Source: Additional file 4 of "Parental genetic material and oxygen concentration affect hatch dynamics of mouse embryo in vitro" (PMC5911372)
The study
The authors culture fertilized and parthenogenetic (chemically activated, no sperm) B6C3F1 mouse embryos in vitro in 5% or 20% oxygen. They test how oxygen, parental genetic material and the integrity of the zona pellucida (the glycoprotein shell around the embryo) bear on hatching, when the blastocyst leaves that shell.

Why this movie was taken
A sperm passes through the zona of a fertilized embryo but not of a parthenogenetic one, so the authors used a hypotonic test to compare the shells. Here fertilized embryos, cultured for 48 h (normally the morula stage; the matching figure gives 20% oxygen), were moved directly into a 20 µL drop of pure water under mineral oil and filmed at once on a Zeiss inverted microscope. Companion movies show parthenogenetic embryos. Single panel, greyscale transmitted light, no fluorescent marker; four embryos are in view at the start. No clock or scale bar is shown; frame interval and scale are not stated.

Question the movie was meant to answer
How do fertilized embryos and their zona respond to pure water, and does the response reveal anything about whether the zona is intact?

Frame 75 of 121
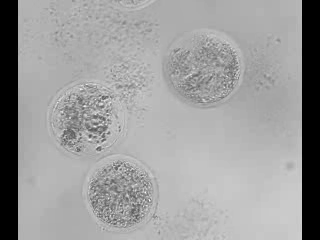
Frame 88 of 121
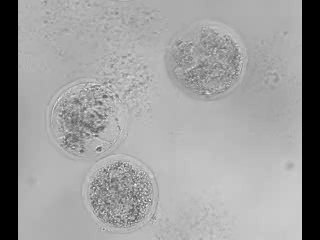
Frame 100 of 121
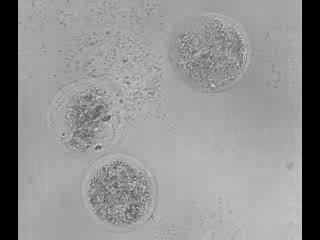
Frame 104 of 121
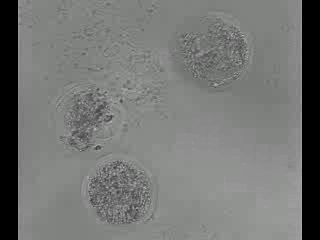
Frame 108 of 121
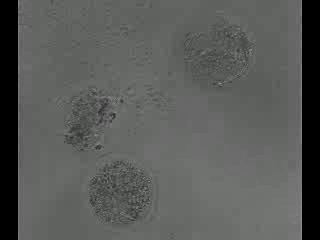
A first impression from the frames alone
A late-growing clear compartment with a thin wall collapses as cytoplasm is discharged. A clear region with a curved boundary becomes visible in the late 80s and remains through frame 97. By frame 100 it has shrunk, the granular mass is narrower, a dark fragment sits near the exit and the outside cloud is richer. The right and lower embryos keep continuous positions across frames 99 to 100, so a long time skip is an unlikely full explanation. Inference: one blastomere or vesicle kept an effective osmotic barrier long after others burst and acted as a piston. That would mean cells of one embryo differ greatly in resistance to water, for example by size, polarity or water channel content. The loss of image detail at frame 100 limits confidence.

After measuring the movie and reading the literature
Leaky egg shell swells, then abruptly shrinks
In pure water the leaky shell of one mouse embryo swelled slowly and then shrank by about 5% in radius in one recorded step as its contents shifted, which fits build-up and release of pressure but does not show that one surviving cell acted as a piston.

What cannot be tested comes first. No membrane or viability marker, focal stack or frame interval exists, so nobody can tell here whether the clear area was a living cell, a vesicle or vacated space, or how fast it changed.

A mouse embryo in pure water takes up water until its cells lyse; if the zona has a hole, contents leave. The first reader saw a clear, thin-walled compartment grow in the left embryo and collapse by frame 100, and proposed a resistant cell acting as a piston.

The clear area is real in this one embryo: it enlarges from about frame 84 and shows a bright wall at 86-96. Its change begins at frame 98. Full collapse is not supported, because a smaller walled clear area remains at 100-104, where compression is heavy. The richer cloud is close to background change, though the cloud moves unusually far from the exit. None of eight embryos in the companion water movies shows a walled area that then shrinks.

The zona gives a firmer result. Its radius grows slowly, then drops by 2.2-2.4 of about 41 px at 98-100 and stays small, while the neighbour does not change. Artificially shrunken and compressed images return close to the right value. Tracking 11 embryos, a drop of about 1 px or more at a discharge occurs in 2 of 7 from the fertilized and drilled groups and in 0 of 4 intact parthenotes, all of which swell by 2.5-3.6 px. Smaller drops are not specific: 5 of 7 against 1 of 4, with tracking jumps of similar size. The large recoil is therefore a two-embryo finding.

The simplest account is an inflated elastic shell that recoils when contents shift or escape. Radius change is seen; pressure and elasticity are inferred. Swelling precedes the visible clear area and the exit cloud does not clearly grow while that area enlarges. Against this account, most leaking embryos lack a large drop, swelling accelerates late, and the wall changes before the zona recoils, so a late-bursting cell remains possible at about 12-15%.

Frame 100 also begins the fade, and the other embryos take larger steps. A time gap may hide a slower recoil; it would not make the contraction itself.

The source paper reports leakage and Fig. 4b shows one still per group. It does not show zona swelling, recoil or lysis order in what was read. Ordinary osmotic mechanics suffices. The useful follow-up is zona diameter over time in intact and breached embryos with a membrane dye.

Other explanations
1. A late-surviving blastomere or vesicle swelled and burst as a piston: about 15%. For: thin wall, late acceleration, wall change at 98 before recoil at 100. Against: swelling predates it; exit cloud does not clearly grow during 81-97 (0.037 to 0.043); a walled area persists at 100-104; 0 of 8 companion embryos repeat it.
2. A time gap or edit is the main cause of the abruptness: about 15%. For: frame 100 is the fade onset; neighbours take larger steps. Against: changes begin at 98; companion fades show no jump; a gap cannot itself make a contraction that lasts to frame 107. It could hide a slower recoil.
3. Focus or compression artefact: under 5% for the zona drop (neighbour unchanged, synthetic control), but a real limit on reading the walls at 100-104.
4. Difference in cell size, polarity or water channels: untestable here, since stage and cell identity cannot be read.

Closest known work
Nearest opened: PMC5911372 (source): same embryos and leak. What is left as new is only the measured slow zona swelling and abrupt shrinkage, large in 2 of 7 breached-group embryos and 0 of 4 intact. PMC8833750 (review, passages opened): early mouse embryos take up water mainly by simple diffusion, morulae via AQP3; it concerns stage, not differences between cells in one embryo or lysis in water. PMC8564066 (passages opened): piezo hole in morula zona for assisted hatching; no hypotonic test in the passages. PMC6006714 and PMC9116052 (openings only): partial blastomere loss after cryopreservation, a different stress. Searches on hypotonic lysis, zona elasticity and collapse gave no direct match in the open literature; older paywalled work was not searched.

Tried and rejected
Clear fraction as a collapse measure: it rises when the granular mass narrows. Whole-embryo phase correlation of the left embryo at 98-100: unreliable (-6.9 to -8.3 px). Cloud texture as evidence of more cloud: near background change. Small zona drops as a leak signature: also seen in 1 of 4 intact embryos. Isolated tracker jumps not used: drilled left +0.97 at 84-86 and -0.48 at 104-106, drilled right +0.79 then -0.40 at 81-86, main right +0.62 at 64-67, main lower +0.41 at 36-38 and +1.23 at 103-105 (its starting circle was slightly off). A first all-embryo run returned no output and was replaced by a check.

